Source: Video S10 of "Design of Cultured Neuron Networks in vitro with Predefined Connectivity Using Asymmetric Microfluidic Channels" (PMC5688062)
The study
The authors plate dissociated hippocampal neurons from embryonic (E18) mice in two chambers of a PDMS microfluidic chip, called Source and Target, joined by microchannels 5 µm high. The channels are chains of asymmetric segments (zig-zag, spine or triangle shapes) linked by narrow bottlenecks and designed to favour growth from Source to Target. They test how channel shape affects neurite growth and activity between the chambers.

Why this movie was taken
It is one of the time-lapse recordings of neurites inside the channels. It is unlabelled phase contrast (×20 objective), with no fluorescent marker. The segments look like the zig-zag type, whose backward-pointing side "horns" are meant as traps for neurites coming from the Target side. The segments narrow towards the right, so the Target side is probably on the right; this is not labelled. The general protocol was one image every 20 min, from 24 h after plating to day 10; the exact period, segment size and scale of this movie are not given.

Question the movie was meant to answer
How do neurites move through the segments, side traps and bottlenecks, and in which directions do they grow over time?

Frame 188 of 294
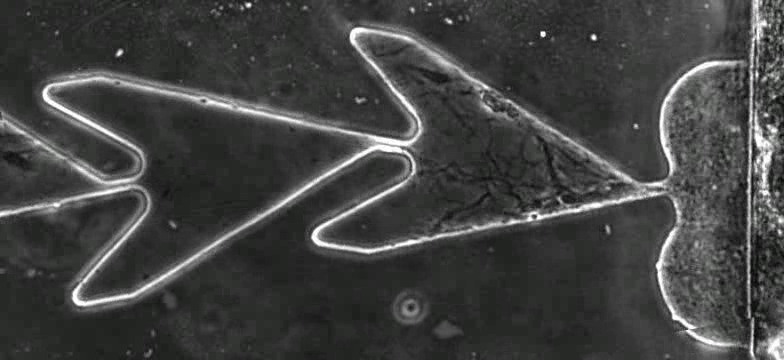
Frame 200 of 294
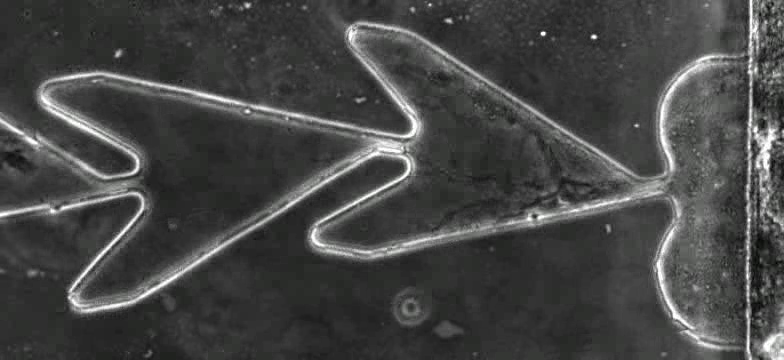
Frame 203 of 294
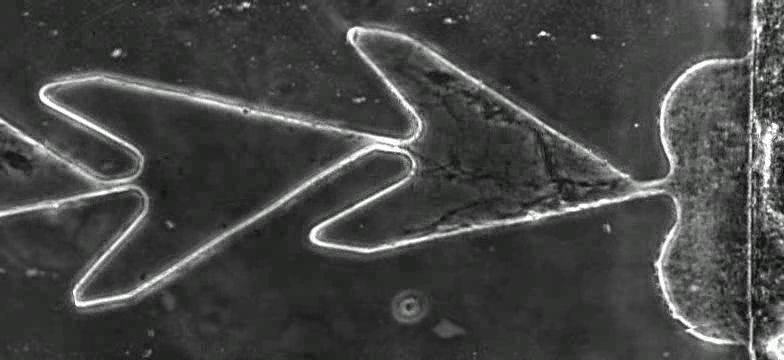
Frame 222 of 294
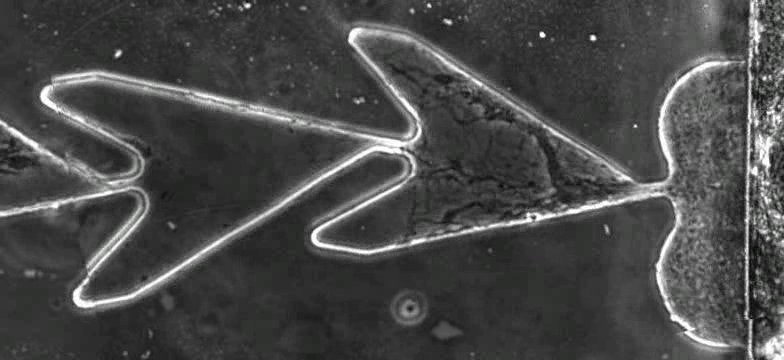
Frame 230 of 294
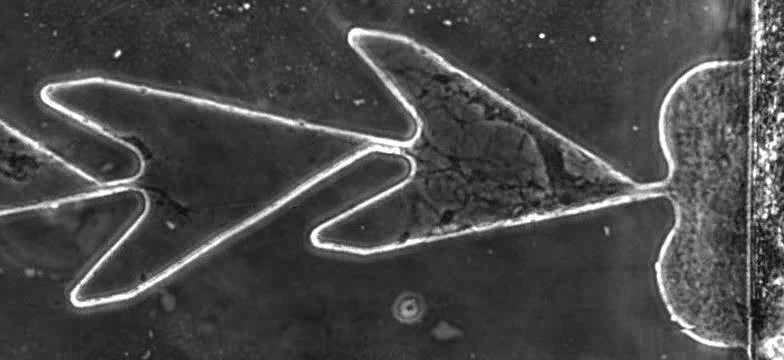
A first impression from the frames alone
The trap turns a probable Target neurite around, and its tip then parks on the lip instead of entering the adjacent bottleneck. Seen: a tip enters the upper horn after a run along the outer wall and is not seen for about 28 frames. A tip then reappears at the blind end around frame 206, follows the inner wall to the lip by about frame 214, and stays there to the end although the constriction is right beside it. Established: axons follow edges and resist sharp turns. Inference: the horn works as a delay plus a redirector, and the lip itself acts as a second stop, because leaving it needs another sharp turn. A design described only as a dead-end trap would not predict this two-stage arrest. One continuous neurite is inferred, since the shaft is partly hidden in the wall halo.

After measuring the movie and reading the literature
Trapped neurite turns around, then stalls at lip
In one movie, one nerve fibre probably growing the wrong way down a one-way channel entered a dead-end pocket, waited, came back along the other wall and then stayed partway round the rounded lip beside the next opening until filming ended.

What the claim of a geometric stop needs, several channels and lips of different radius, could not be tested here. One check that could be run came out mixed. What follows rests on one neurite in one movie.

The path is real. In the second zig-zag segment a neurite arrives through the right-hand neck at about frame 172 and runs along the outer wall at about 44 px per frame, reaching the blind end of the upper horn by frame 179. It does not vanish: a weak mark stays there until about frame 205. A tip then follows the inner wall, more slowly, to the lip by about frame 214. Its dark end is found there in 81 of 81 remaining frames and in 0 of 98 control frames, with no net drift. It is not inert: a thin process points away in frame 244 and the shaft darkens backwards.

One neurite making a U-turn is the best reading. No process is seen leaving the left-hand neck until about frame 226-228, so contact with that newcomer did not cause the first stop. Target origin is inferred, since nothing is labelled.

The authors made this movie to show the turn. Legend, Results and Discussion describe axons that overcome traps by turning up to 180 degrees. Figures 1-5 and Supplementary Fig. S1 do not show the blind-end dwell or the lip stop. Those timings are all that is left as new.

Why it stops is untested. Reports that axons follow edges and avoid turns above 90 degrees fit a stop on a convex bend, and a 2026 preprint describes traps that force growth cones to reroute. But the tip had already rounded about 58 degrees of the bend, and earlier followed a tighter, though concave, turn of 164 degrees. A simple growth stall explains the picture about as well, and influence from oncoming neurites is not excluded.

The full sequence repeats in 0 of 3 other movies, which are 2 independent channels. In S1 a bundle stays in its horn. In S9 a visible end remains at a lip shoulder reached by another route, but hidden growth cannot be excluded. Segment 1 of this movie gives no clean test.

Verdict: observation confirmed, with the invisible interval corrected to a dwell; delay and redirection well supported for this neurite and largely reported already; lip shape as cause unproven. Sparse labelling and a series of lip radii would test it.

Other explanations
(a) Non-geometric stall (growth exhausted, stable adhesion or maturation), about 35%. For: the earlier 26-frame pause; shaft changes backwards after arrest; the stop lies midway round the bend. Against: the stop falls on the bend and not on the straight wall. Untested.
(b) A diffusible or remote influence of oncoming Source neurites, about 20%. For: processes are in the adjacent segment from about frame 185-193 and leave the same neck at about 226-228; later contact could hold the tip. Against: none visible at the lip at arrest. Untested.
(c) The lip process is a different neurite, about 7%. Against: a front moves from blind end to lip, and no process is seen leaving the left neck before about 226.
(d) Halo or focus artefact, under 3%. Against: 81 of 81 frames versus 0 of 98 controls.

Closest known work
Nearest: PMC5688062 (source, opened), which reports for this same movie the turn of up to 180 degrees and escape from traps. Left as new: only the time course of one neurite (about 26 frames at the blind end) and its lip stop for at least 81 frames.
PMC13174506 (opened, passages; 2026 preprint): growth cones routed into dead-end traps are 'forced to reroute to continue growth'; failures stall at intermediate positions. Same idea, other geometry and organoid axons; no lip stop in the passages read.
PMC11497309 (opened, passages): axons follow edges and avoid turns above 90 degrees; no horn or lip.
PMC4630305 (opened, passages): barbed channels; backward axons never passed more than two barbs; no single-tip time course in the passages read.
PMC8900719 (opened, passages): stomach-shaped structures whose channels redirect wrong-way axons; other geometry.

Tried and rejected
Against the lip reading: the stop is about 58 degrees into the bend, not at its start as I first wrote; no horn-route repeat in 3 movies (2 independent channels); in S1 the horn bundle stays in the horn. Segment 1 of S10 gives no clean test: upper-horn neurites meet the inner wall up from the lip and spread, and the processes reaching the neck at frames 150-158 cross the open middle. The outer-wall speed here is far above the mean backward velocity plotted for medium zig-zag channels (about 2 µm/h, read off Fig. 4B), if 20 min/frame holds; unexplained, so the frame interval or the kind of growth measured may differ. Contact with the emerging neurite as the first cause was rejected on timing. A blob moving rightwards on the outer wall after frame 187 (s about 175 to 50 by about frame 240) is unexplained. The two scale estimates disagree (0.36 and about 0.5 µm/px).

